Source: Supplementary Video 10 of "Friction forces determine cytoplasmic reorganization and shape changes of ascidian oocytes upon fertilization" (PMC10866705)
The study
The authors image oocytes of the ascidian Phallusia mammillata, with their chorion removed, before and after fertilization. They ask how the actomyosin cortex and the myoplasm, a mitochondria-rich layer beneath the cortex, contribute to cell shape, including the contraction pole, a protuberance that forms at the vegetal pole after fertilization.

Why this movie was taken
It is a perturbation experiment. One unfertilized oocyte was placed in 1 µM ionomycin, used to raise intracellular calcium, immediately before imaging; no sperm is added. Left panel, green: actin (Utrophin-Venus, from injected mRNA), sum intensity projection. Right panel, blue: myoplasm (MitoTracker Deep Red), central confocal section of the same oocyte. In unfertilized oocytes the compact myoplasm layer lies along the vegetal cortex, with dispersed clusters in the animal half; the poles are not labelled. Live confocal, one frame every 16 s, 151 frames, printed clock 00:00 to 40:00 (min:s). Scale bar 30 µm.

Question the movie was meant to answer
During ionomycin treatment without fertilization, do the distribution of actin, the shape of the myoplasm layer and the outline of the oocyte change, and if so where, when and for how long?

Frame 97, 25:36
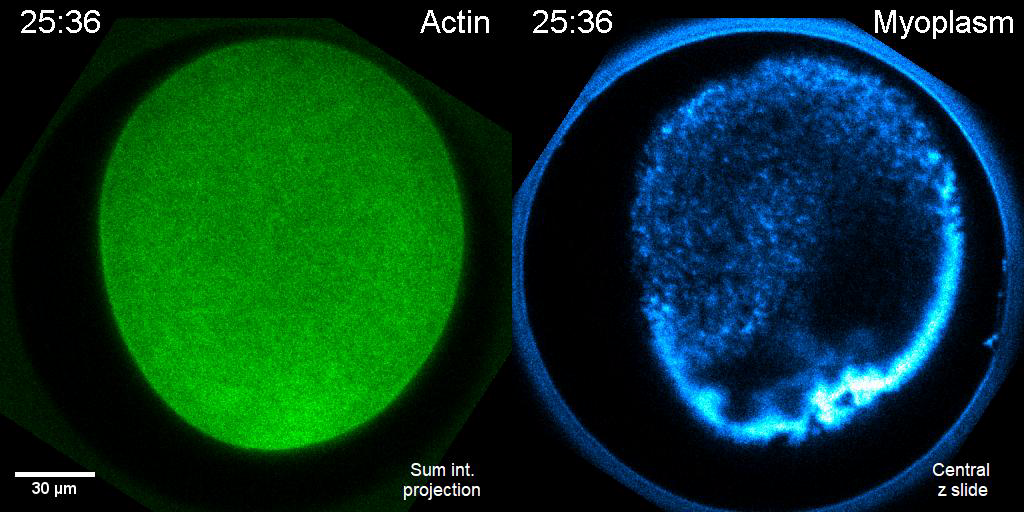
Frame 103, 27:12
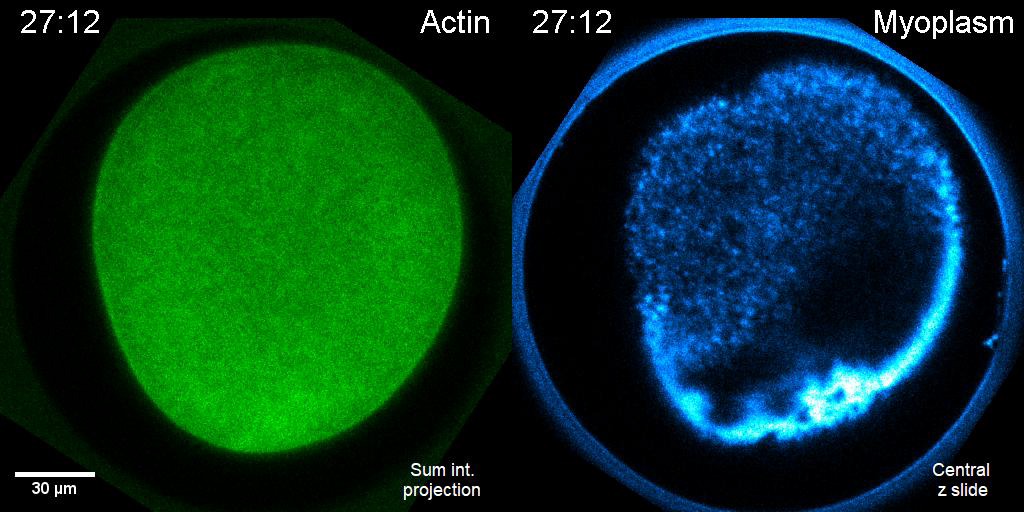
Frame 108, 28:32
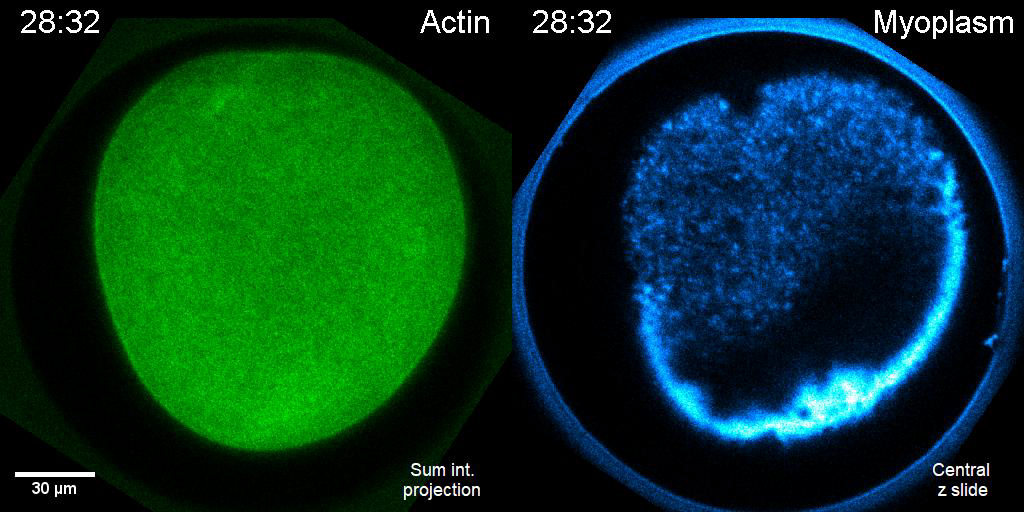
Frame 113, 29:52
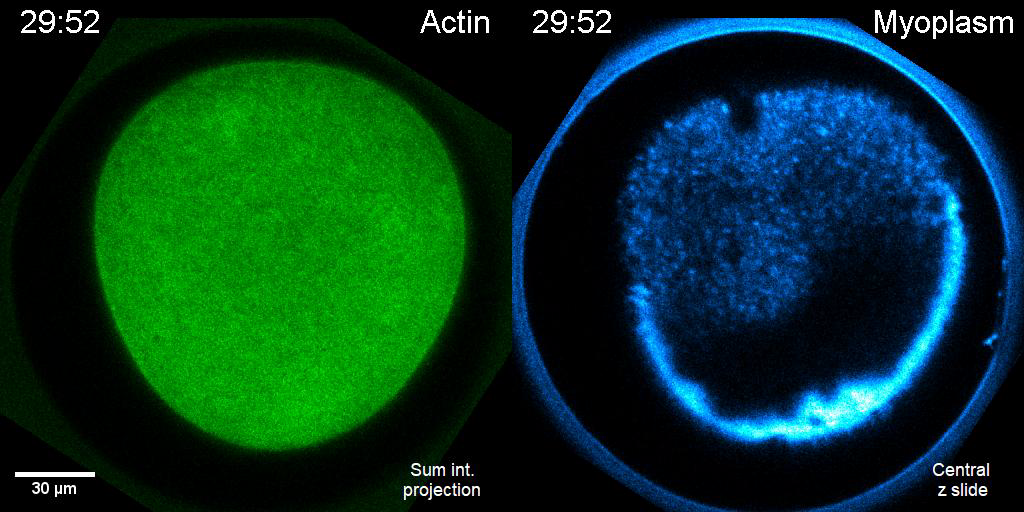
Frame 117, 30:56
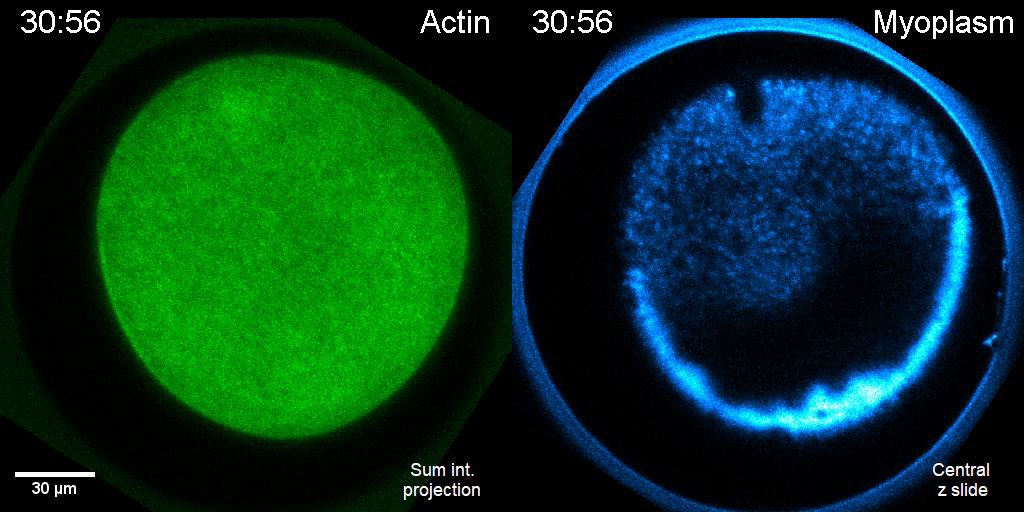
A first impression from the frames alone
A lasting mitochondria-free slot at the animal cortex, with recurring actin over its mouth and no polar body. Seen: a step in the mitochondrial border from about 25:00 becomes a slot a few micrometres wide, perpendicular to the cortex, that persists to 40:00. A Utrophin-Venus arc, patch or short streak comes and goes at the same place from about 27:28, lying inside the projected outline. Inference: this could be a perpendicular meiotic spindle excluding mitochondria, or a furrow or dent from polar-body emission that failed or regressed. Established: raised calcium can release ascidian oocytes from metaphase I arrest. The slot's long life and the lack of a polar body make either reading incomplete.

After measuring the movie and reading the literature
Calcium-treated egg may attempt a polar body
In the one egg filmed, about 24 minutes after a calcium ionophore was added without sperm, a mitochondria-free notch opened near the last traceable position of the actin patch that normally sits beside the meiotic spindle, and an actin arc there turned into a plug; this may be a late attempt at polar-body division, but spindle, DNA and membrane were not labelled.

The tests that would settle this, labelling spindle, DNA and membrane, cannot be made here; the case rests on one egg in one movie.

An ascidian egg waits in metaphase of meiosis I with its spindle under the animal pole; fertilization raises calcium, and the first polar body is pinched off there (established knowledge; arrest). This egg received only ionomycin.

The notch is real. The mitochondrial border sags from about 24:15, becomes a slot roughly 8-10 µm wide, is deepest (about 16 µm) at 30:40, shrinks to 5-6 µm near 35:00-37:00 and deepens again to about 9 µm. The local actin is real: in 27 of 27 frames from 27:44 to 34:40 it exceeds anything in a matched control window. The first description needs three changes. The actin is one continuous episode with a faint late return. It starts as an arc over the mouth, then becomes a plug whose depth follows the slot base. And absence of a polar body is not shown, because the actin panel is a sum projection.

The site is suggestive. The animal actin patch visible at the start drifts left and fades at about 18-20 min; after an untracked gap, the slot opens about 10-20 µm from its last positions. The paper places such a patch at the meiotic spindle in unfertilized oocytes. In two of four opened movies of fertilized eggs, flattening or a shoulder precedes an animal body at about 9-10 min; in Video 7 it is about 12 µm wide with a bright actin rim. The plug here is of similar size. I therefore favour delayed polar-body cytokinesis at about 60%, with completion undecided.

Evidence against it is substantial. The event is 17-19 min later than in fertilized eggs. No separate body is seen. The arc narrows overall from 18 to 10 µm, but not steadily, and its area grows meanwhile. Column-wise actin depth correlates only moderately with slot depth (0.51). Some actin excess near the rim precedes the arc. Slot brightness cannot tell cytoplasm from medium. A passive fold of weak animal cortex (about 20%) fits the link between slot depth and egg shape.

The paper prints the notch without comment in Fig. 6e at 30 and 40 min. Fig. 6d, another ionomycin oocyte, shows an unlabelled round body near the animal side, which might be a polar body. Local actin in ascidian polar-body emission (PMC7760350) and meiotic furrows that regress in C. elegans (PMC7571700) are known. What remains new is a description in one egg; cause and mechanism are untested.

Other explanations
(a) Passive fold or dent of weak animal cortex during the late shape change, about 20%. For: slot is deepest while the animal side is flattened (top radius 77.2 µm at f95, 71.2 at f120), halves as the egg rounds; an inward fold would brighten Utrophin in projection. Against: near the spindle-patch site; the strong actin object appears about 3 min after the step. It could coexist with the main reading.
(b) Perpendicular spindle excluding mitochondria without cytokinesis, about 12%. For: place, no mitochondria. Against: an actin arc becoming a plug is not expected from a spindle alone; depth changes between 16, 5 and 9 µm with egg shape. No microtubule label.
(c) Artefact or chance overlap in projection, about 8%. For: green is a sum projection and blue one plane; identity in z is unproven. Against: actin and slot agree in x within a few px and move together for 27 frames; no frame duplication.
(d) A completed polar body lodged in the dent is within the main reading. For: size; the Fig. 6d round body in another oocyte. Against: signal gone by 35:28.

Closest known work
Nearest opened: PMC7760350 (passages): ascidian eggs arrested at metaphase I; polar bodies form by cortical outpocketing with a local actin cap and midbody remnant. Same: Phallusia eggs, animal site, local actin. Differs: live imaging is of fertilized eggs, and no mitochondria-free notch appears in the passages read. PMC7571700 (passages): C. elegans meiotic furrows and rings that constrict then regress, e.g. after MEI-1 loss. Same: failed emission after ingression. Differs: organism and cause. PMC10866705 (source; passages and figures): same oocyte and notch, not described. Search-result openings only, not opened: PMC3179692 (mouse cap and second membrane change), PMC10569601 (C. elegans ingression), PMC3377674 (ionomycin, starfish). What is left as new: only the description of a long-lived animal mitochondria-free notch with an actin plug in one ionomycin-treated ascidian egg.

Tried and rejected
Early border tracing failed at some frames (47-71 µm depths in a check were false) and was redone with local flanks. Slot content by blue intensity: inconclusive (wall blur alone predicts about 50 grey levels). Bump outside the green outline: none, a weak negative in projection. Animal-patch tracking past f73: at noise level (f79 excess 2.5), not used. Single-column actin depth: jumps, Spearman 0.51; blob centroid used instead, both reported. Video 7 as slot control: rejected because mitochondria clear from the animal pole. Ionophore activation of ascidian eggs: no direct open paper found, so 'raised calcium releases metaphase I arrest' rests on established knowledge.

